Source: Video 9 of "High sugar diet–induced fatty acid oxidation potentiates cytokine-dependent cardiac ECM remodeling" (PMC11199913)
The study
The authors rear adult Drosophila on a normal diet (0.15 M sucrose) or a high sugar diet (1 M sucrose), alter genes in the pericardial cells that flank the heart, and examine lipid metabolism, gene expression, the matrix around the heart and heartbeat.

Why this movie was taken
It belongs to a set of four heart recordings (Videos 6 to 9) comparing diets and genotypes. This fly was on the high sugar diet. Its genotype is dot-Gal4/whd[TKO.GS00854]; UAS-Cas9/tub-Gal80ts: CRISPR/Cas9 knockout of whd, which codes for a rate-limiting enzyme of fatty acid oxidation, targeted to the pericardial cells with temperature-controlled Gal4. Single bright-field view, no fluorescent marker, of the second chamber of the cardiac tube in a semi-intact adult female; neighbouring pericardial cells and fat tissue were removed to expose the tube. 20x water immersion lens. Captured at 100 frames per second for 10 s and played at 100 fps; this file has only 300 frames, so it was probably resampled. No printed clock or scale bar.

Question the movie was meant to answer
How do the walls of the heart tube move over time in this fly, and what are the rate and rhythm of the beat?

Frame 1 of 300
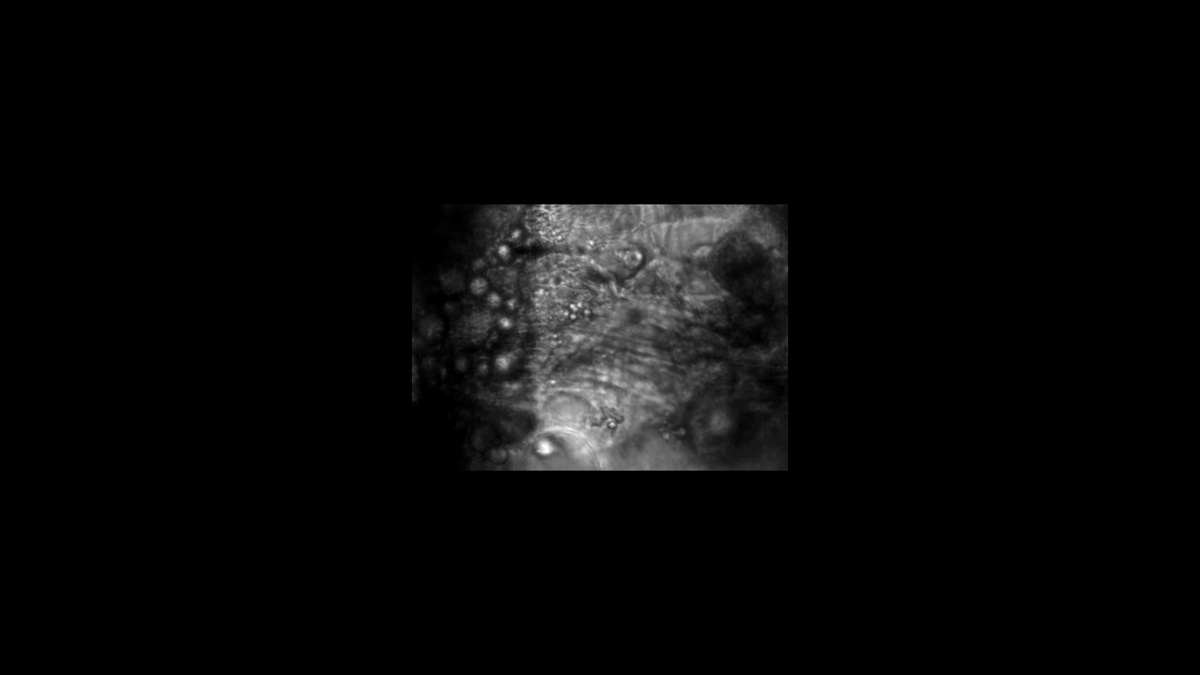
The Drosophila heart is a muscular tube beneath the dorsal abdominal cuticle, its wall built from paired cardiomyocytes. Their mostly circular myofibrils squeeze the lumen at systole; at diastole the wall relaxes and hemolymph enters through valved ostia. A sheet of longitudinal muscle lies along the ventral side. The beat is myogenic, so a semi-intact heart can keep beating without nervous input.

Pericardial cells are nephrocytes that filter hemolymph and secrete proteins, some of which reach the matrix around the heart. Here they are the target of the whd knockout. Whd is the fly's CPT1, which passes long-chain fatty acids into mitochondria for oxidation. Any change in beat would therefore probably be an indirect effect on cardiomyocytes, through secreted factors, matrix or lipid handling, on top of the high sugar diet. In other work, such diets disturb fly heart rhythm.

In this frame, fine, roughly parallel strands crossing the middle of the field are probably muscle fibres of the heart wall or the ventral layer. Refractile droplets beside them look like lipid, perhaps from leftover fat tissue, and the rounded bodies along the margin may be remaining cells. Neither wall edge is clear, and one frame cannot separate systole from diastole, so rate and rhythm remain open.

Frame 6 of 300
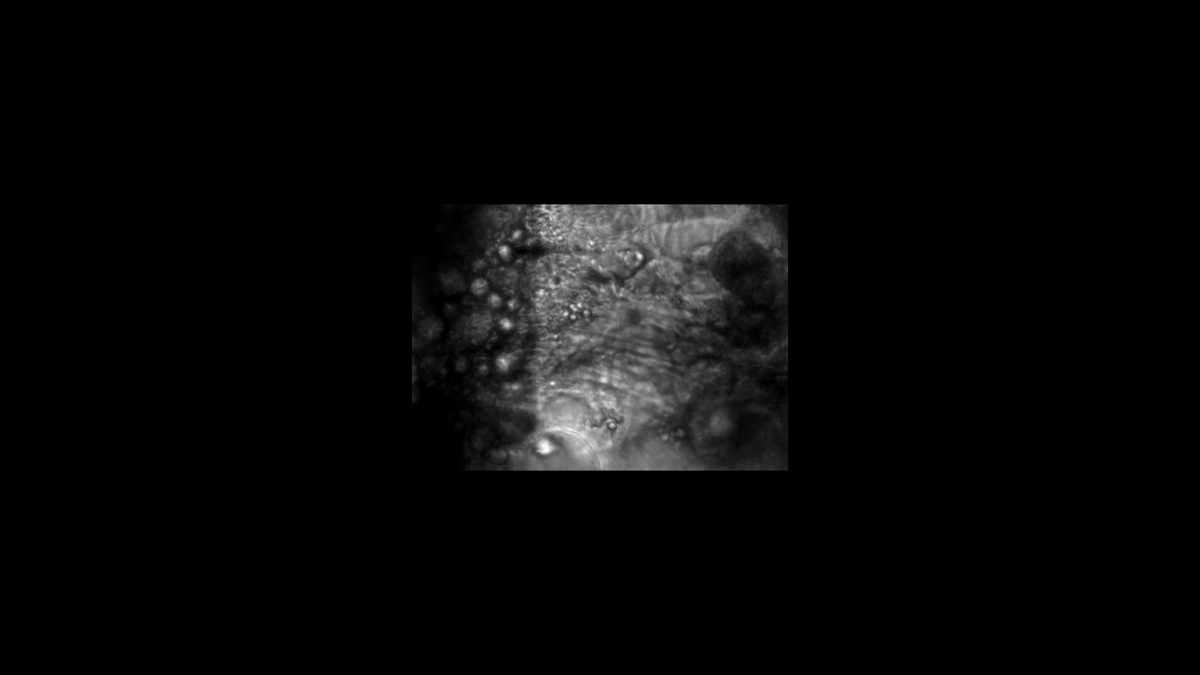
The heart wall is relaxed and almost still, with no beat yet. The droplets on the wall do not measurably move between frames 1 and 6. Only the small droplets beside the large rounded body drift, by about their own edge blur, outward from the tube and toward the dim end of the field, while a spot among the strands becomes brighter. Because this drift runs away from the midline, it does not look like fibres starting to shorten. It is more probably the slow tail of an earlier relaxation, with stretched wall, ventral muscle and matrix settling back after a beat that ended before the recording began, although the brightening may only be tissue coming into focus.

If the file still spans 10 s, this interval lasts about 0.17 s. Fly hearts in similar preparations often beat one to three times per second, so it could hold only part of a resting phase. No contraction has been seen, so the rate and rhythm, like any effect of the whd knockout, remain open.

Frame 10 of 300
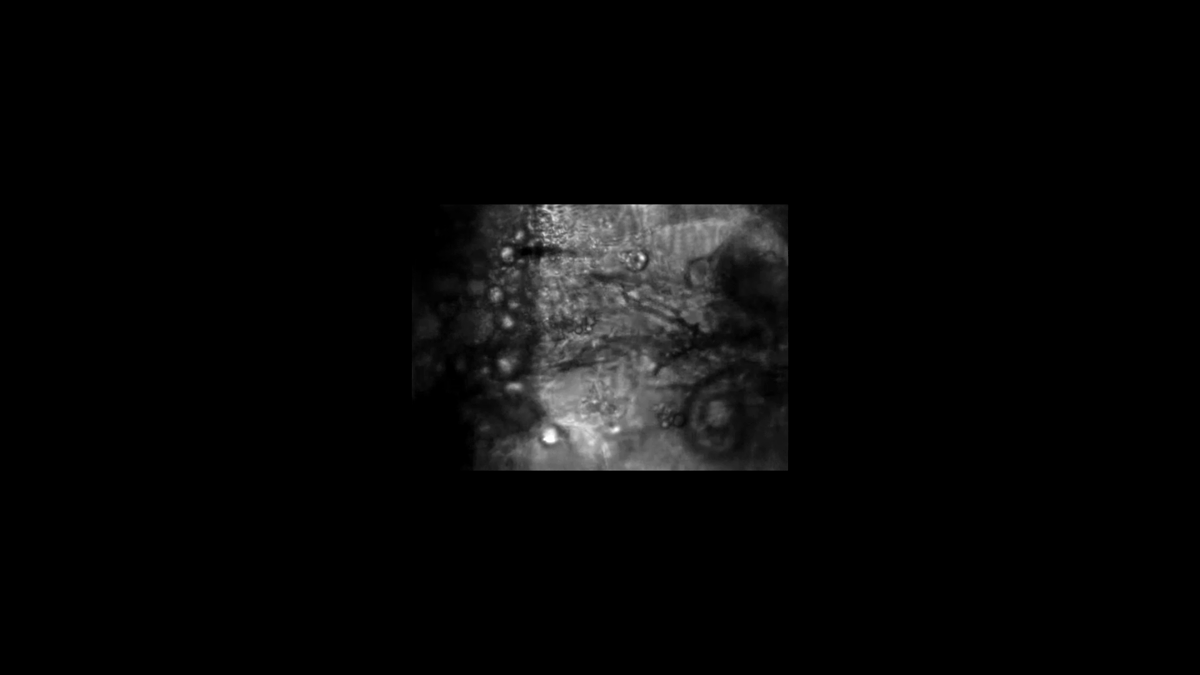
The heart has now probably entered systole. In frame 8 the wall and its surroundings are drawn very slightly lengthwise, away from the dim end, and in frames 9 and 10 the wall contracts abruptly, about 0.07 s if the file spans 10 s. Tissue on both flanks converges on the midline, as droplet clusters on one side and lipid-like droplets on the other move toward each other, while the broad sheet of strands gathers into dark folds. Because most of this early movement runs across the strands, it fits circular myofibrils of the cardiomyocytes shortening and buckling a ventral longitudinal layer. Some marginal droplets also shift lengthwise, so longitudinal muscle may contribute, and part of the change in texture is tissue leaving focus.

The abrupt onset suits near-synchronous excitation, probably calcium entry triggering store release. The small lengthwise tug just before it may mean that a neighbouring segment shortened first and pulled on this one, although tissue outside the tube shifts too, so a small movement of the body wall is also possible. No relaxation is visible yet, so rate, rhythm and any whd effect remain unknown.

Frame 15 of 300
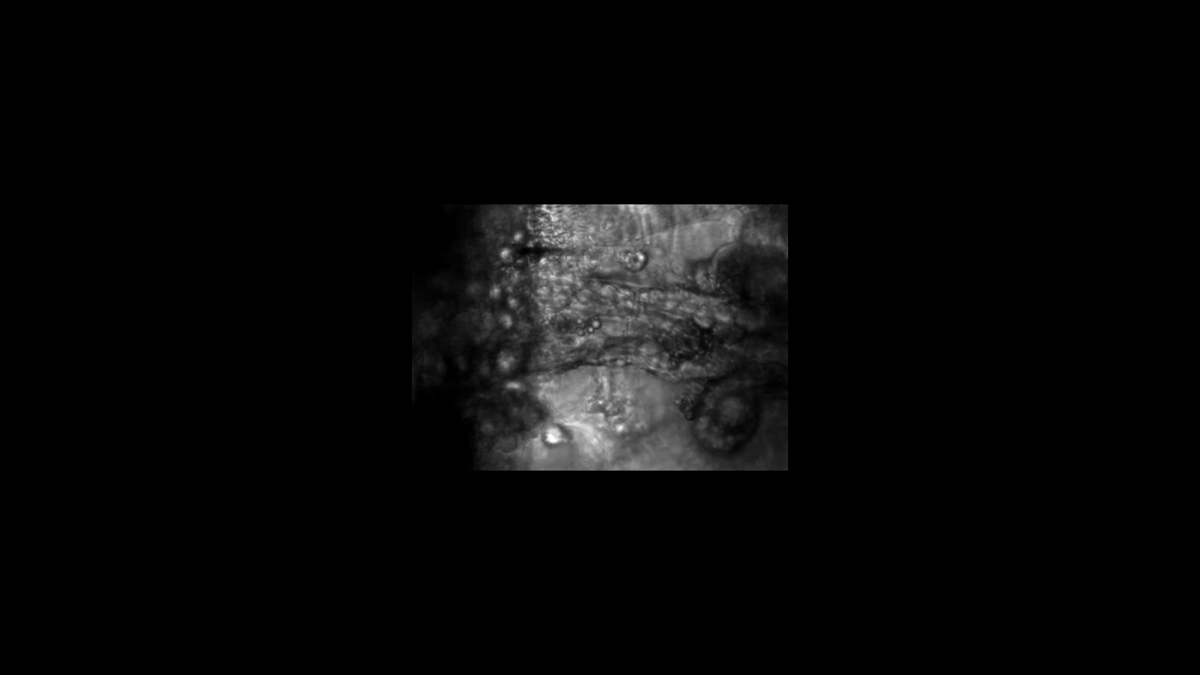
The heart finishes its contraction quickly and then holds it. The wall keeps moving through frames 11 and 12, then stays almost still to frame 15, so shortening takes about 0.1 s and the hold has lasted about 0.1 s, if the file spans 10 s. Both margins of a compact, granular band can now be followed, probably the contracted tube. They may sharpen partly because the wall has moved into focus, so I infer systole from the earlier inward motion, not from a measured diameter.

The droplet cluster beside the tube moves toward it but even farther along its length, so longitudinal muscle or pulling from a neighbouring segment probably contributes more than I first suggested.

During the hold, calcium probably keeps cross-bridges cycling; relaxation would need repolarisation through potassium channels and calcium reuptake by SERCA. No relaxation is visible yet, so this pause could be a normal systolic plateau or the start of a prolonged contraction.

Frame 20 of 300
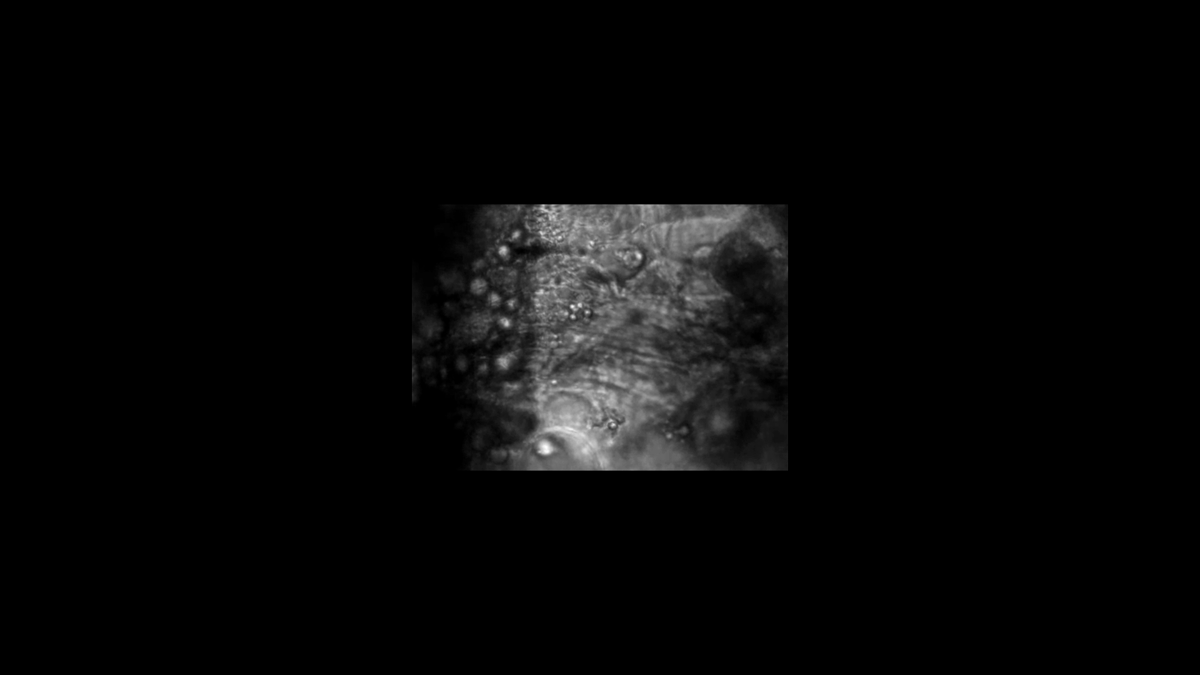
The heart now relaxes, ending the contraction that began around frame 9. The compact band loosens between frames 15 and 17, movement tapers over the next two frames, and the tissue is almost still by frame 20. The wall spreads back into a broad sheet of fine strands, while the droplet cluster by the tube and the clumps along the opposite flank move away from the midline. Some sharpening of the strands is tissue returning to focus, but the opposed outward shifts support real widening, so this is probably diastole.

Falling cytosolic calcium probably lets cross-bridges detach, while stretched matrix and alary muscles, not visible here, pull the wall outward. The hold was therefore a brief plateau, not a sustained contraction. If the file spans 10 s, contraction, hold and relaxation together took about 0.3 s. Rate and rhythm need further beats, and any effect of whd loss needs the companion recordings.

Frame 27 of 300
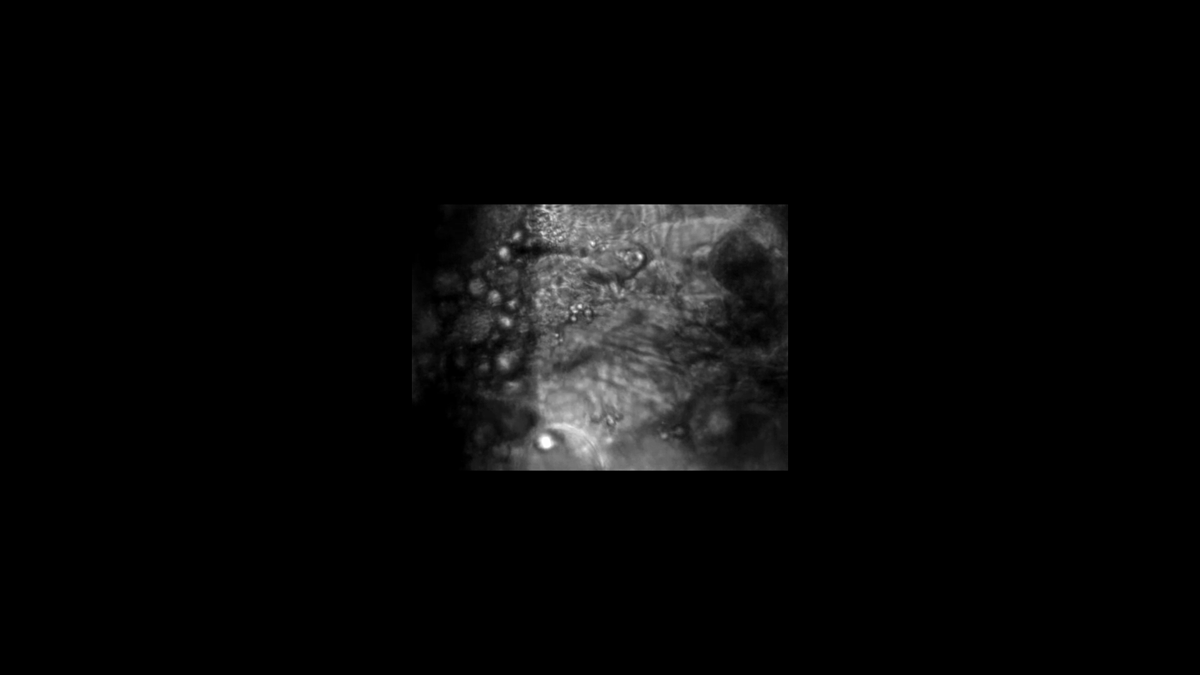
The heart rests in diastole and then starts a second contraction. From frame 20 to 25 the wall stays relaxed and almost motionless, about 0.2 s if the file spans 10 s. By frame 27 the fine strands have lost their spread, a dark fold has formed among them, and the droplet clump and rounded body on one flank have jumped toward the midline. The opposite cluster has moved inward only slightly, so shortening is still early or uneven; the fading detail is partly tissue leaving focus.

Myocyte membranes probably sit polarised during the pause until a pacemaker depolarisation, not visible here, triggers calcium entry and near-synchronous shortening. In frame 26, just before the wall narrows, the tissue is again drawn slightly lengthwise away from the dim end, as in frame 8. The repeat makes a pull from a segment that contracts slightly earlier more likely, though still a guess.

Onset to onset is about 18 frames, giving a first period near 0.6 s, or roughly 1.7 beats per second on the same assumption. One interval cannot show rhythm or any whd effect.

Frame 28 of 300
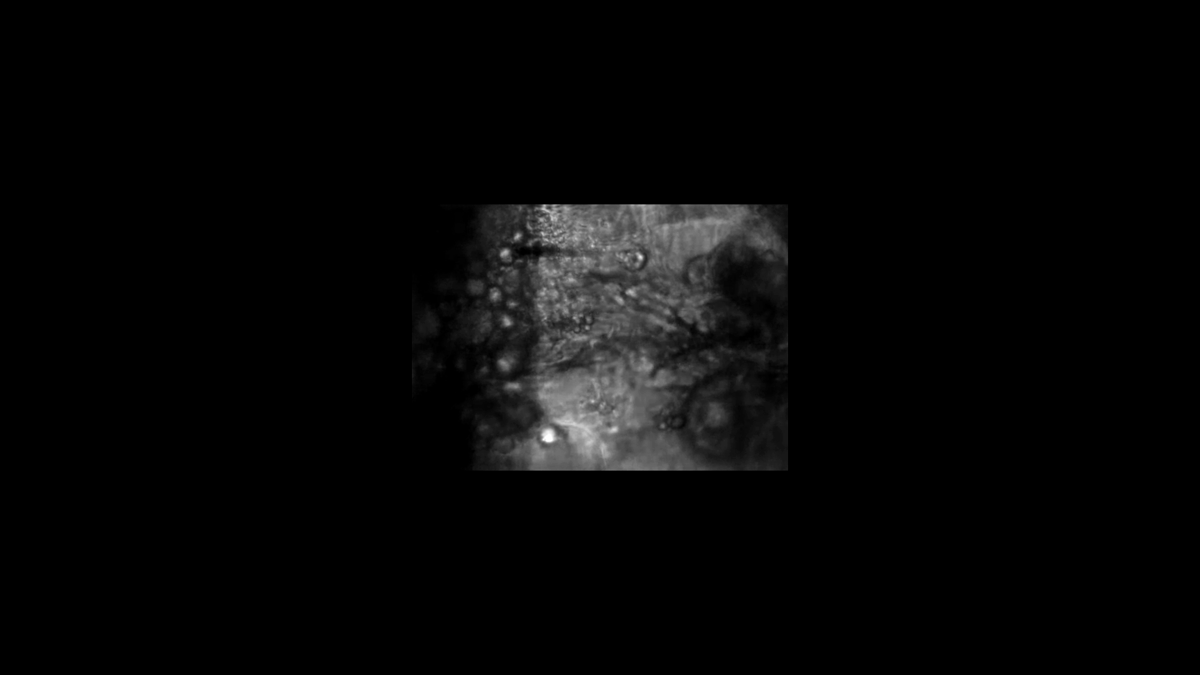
The heart drives its second contraction through its fast phase, with both flanks now shortening toward the midline. The droplet clump that jumped first moves inward again, and the opposite cluster, which had barely moved by frame 27, now comes in by a similar amount. Their separation falls by about a fifth in one frame, roughly 0.03 s if the file spans 10 s. The lag at frame 27 was therefore brief, and fits early shortening better than a flank that fails to contract.

The broad strand sheet collapses into a folded band, as in the first systole, although fine oblique strands have also come into focus. Most bodies at the dim end of the field barely shift, which argues against the whole preparation sliding.

Calcium is probably near its peak, with circular myofibrils cross-bridging across the wall. The repeated pattern suggests that beats are similarly coordinated, but the plateau and relaxation have yet to show, so rhythm stays open.

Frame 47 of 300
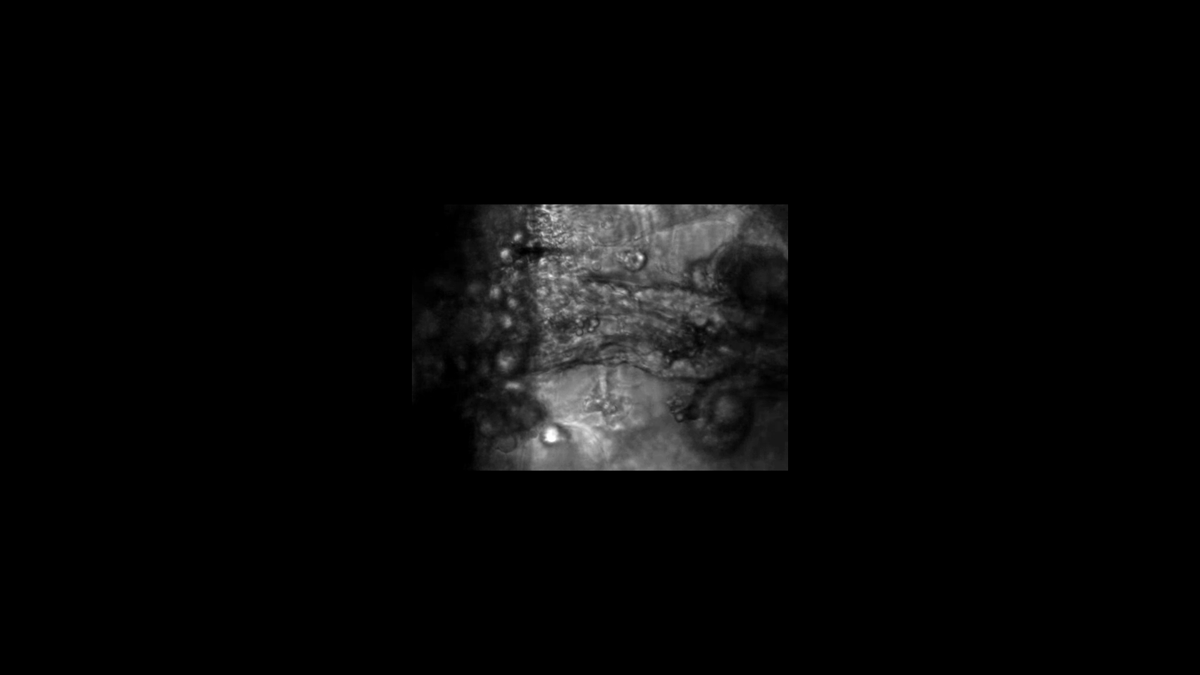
The heart completes its second beat and enters a third, so the cycle now repeats. The wall is compact at frame 31, loosening by 34 and back to a spread strand sheet by 37, then almost motionless through 42. Frames 43 and 44 bring the slight lengthwise tug seen before the earlier beats, and the wall shortens clearly in frame 45. By frame 47 it has gathered again into much the same narrow band, with the flanking droplet cluster drawn toward the tube as before.

The third onset at frame 45 gives an interval of about 18 frames, matching the first. If the file spans 10 s, that is 0.6 s, or roughly 1.7 beats per second. Contraction and rest also last about as long as before, suggesting steady pacemaker firing and calcium clearance, but two intervals cannot rule out arrhythmia.

A pale strand joins the contracted tube's edge to that droplet cluster, perhaps a matrix or alary tether that helps reopen the wall. Any whd effect still needs the companion recordings.

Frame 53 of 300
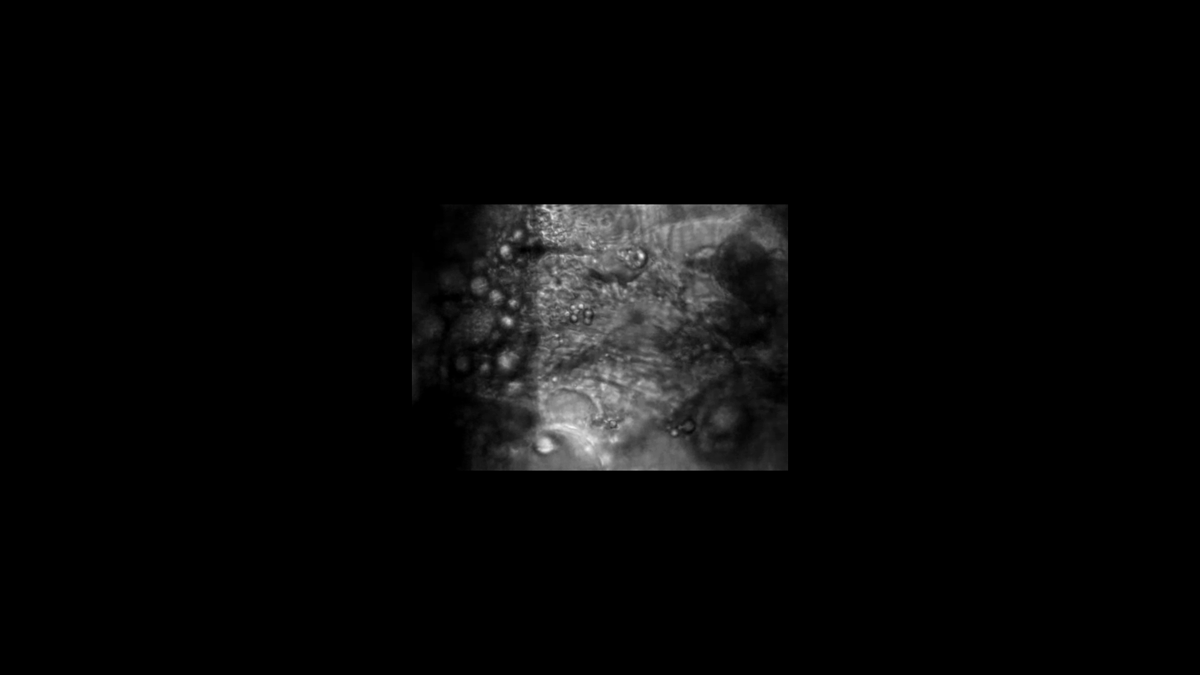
The heart holds its third systole, then relaxes. The wall stays compact through frame 49, begins to slacken at 50 and reopens mostly by 52, with a smaller shift to 53. If the file spans 10 s, that fast phase lasts about 0.07 s. The droplet pairs on the wall and the flanking cluster move in opposite directions, away from the midline, as the folded band spreads into strands, supporting real widening beyond the focus change. The plateau is about as long as in earlier beats, so calcium clearance is probably keeping pace with no prolonged contraction so far.

Relaxation is not perfectly uniform: at frame 51 the wall farther from the dim end has loosened while the nearer part is still folded. Repolarisation may spread along the tube, or local attachments may differ.

The pale strand is straight in systole and curved beside a rounded body in diastole. This fits a tether loaded by contraction and slackened by recoil, although it could be the body's own edge. Rhythm still needs more beats.

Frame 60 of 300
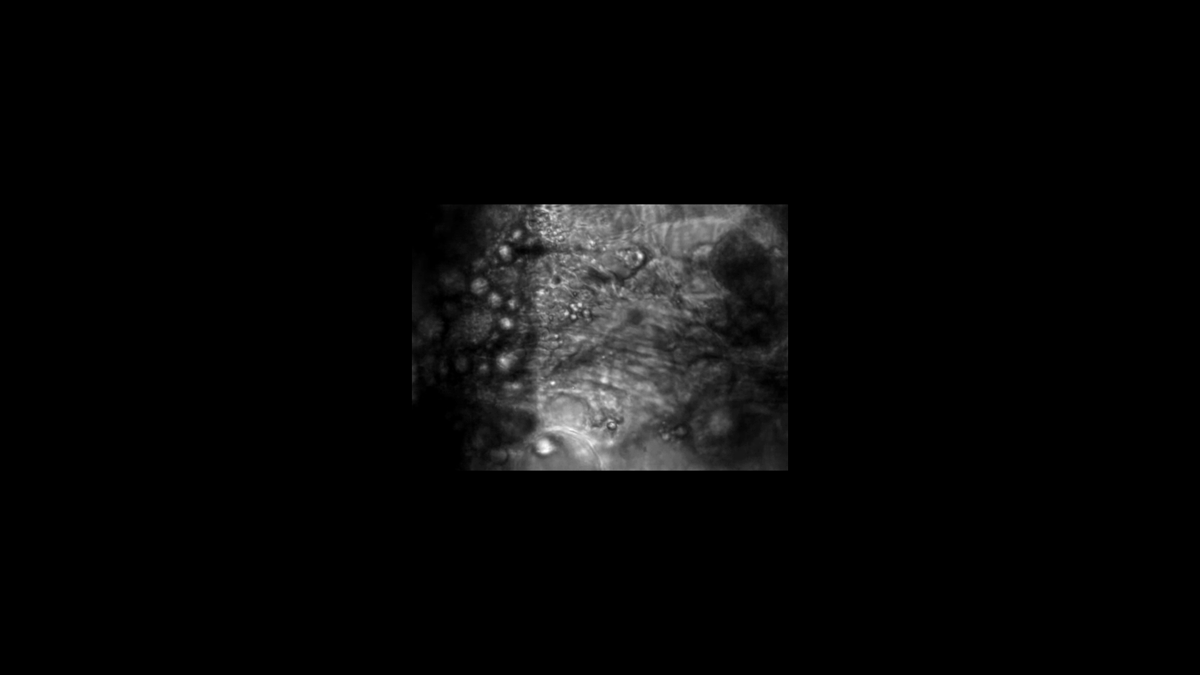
The heart finishes reopening and rests in diastole, with no fourth contraction by frame 60. After the fast recoil, the flanking droplet cluster moves only slightly farther outward, mostly by frame 55. The small droplets beside the large rounded body keep drifting back toward the dim end to about frame 57, and the wall is then almost still. This slow tail is probably viscoelastic recoil of wall and matrix as the last cross-bridges detach, perhaps with some filling, though no lumen can be measured. A further slight shift between frames 57 and 60 is shared by tissue outside the tube, so it is not wall relaxation.

A spot among the strands brightens during settling, much as in frames 1 to 6, which fits both being the end of a relaxation. The pale strand blurs with little tissue movement; its appearance therefore depends on focus, which weakens the tether reading.

The third onset was about 15 frames ago, so at the earlier 18-frame spacing the next beat is not yet late. Rhythm stays open.

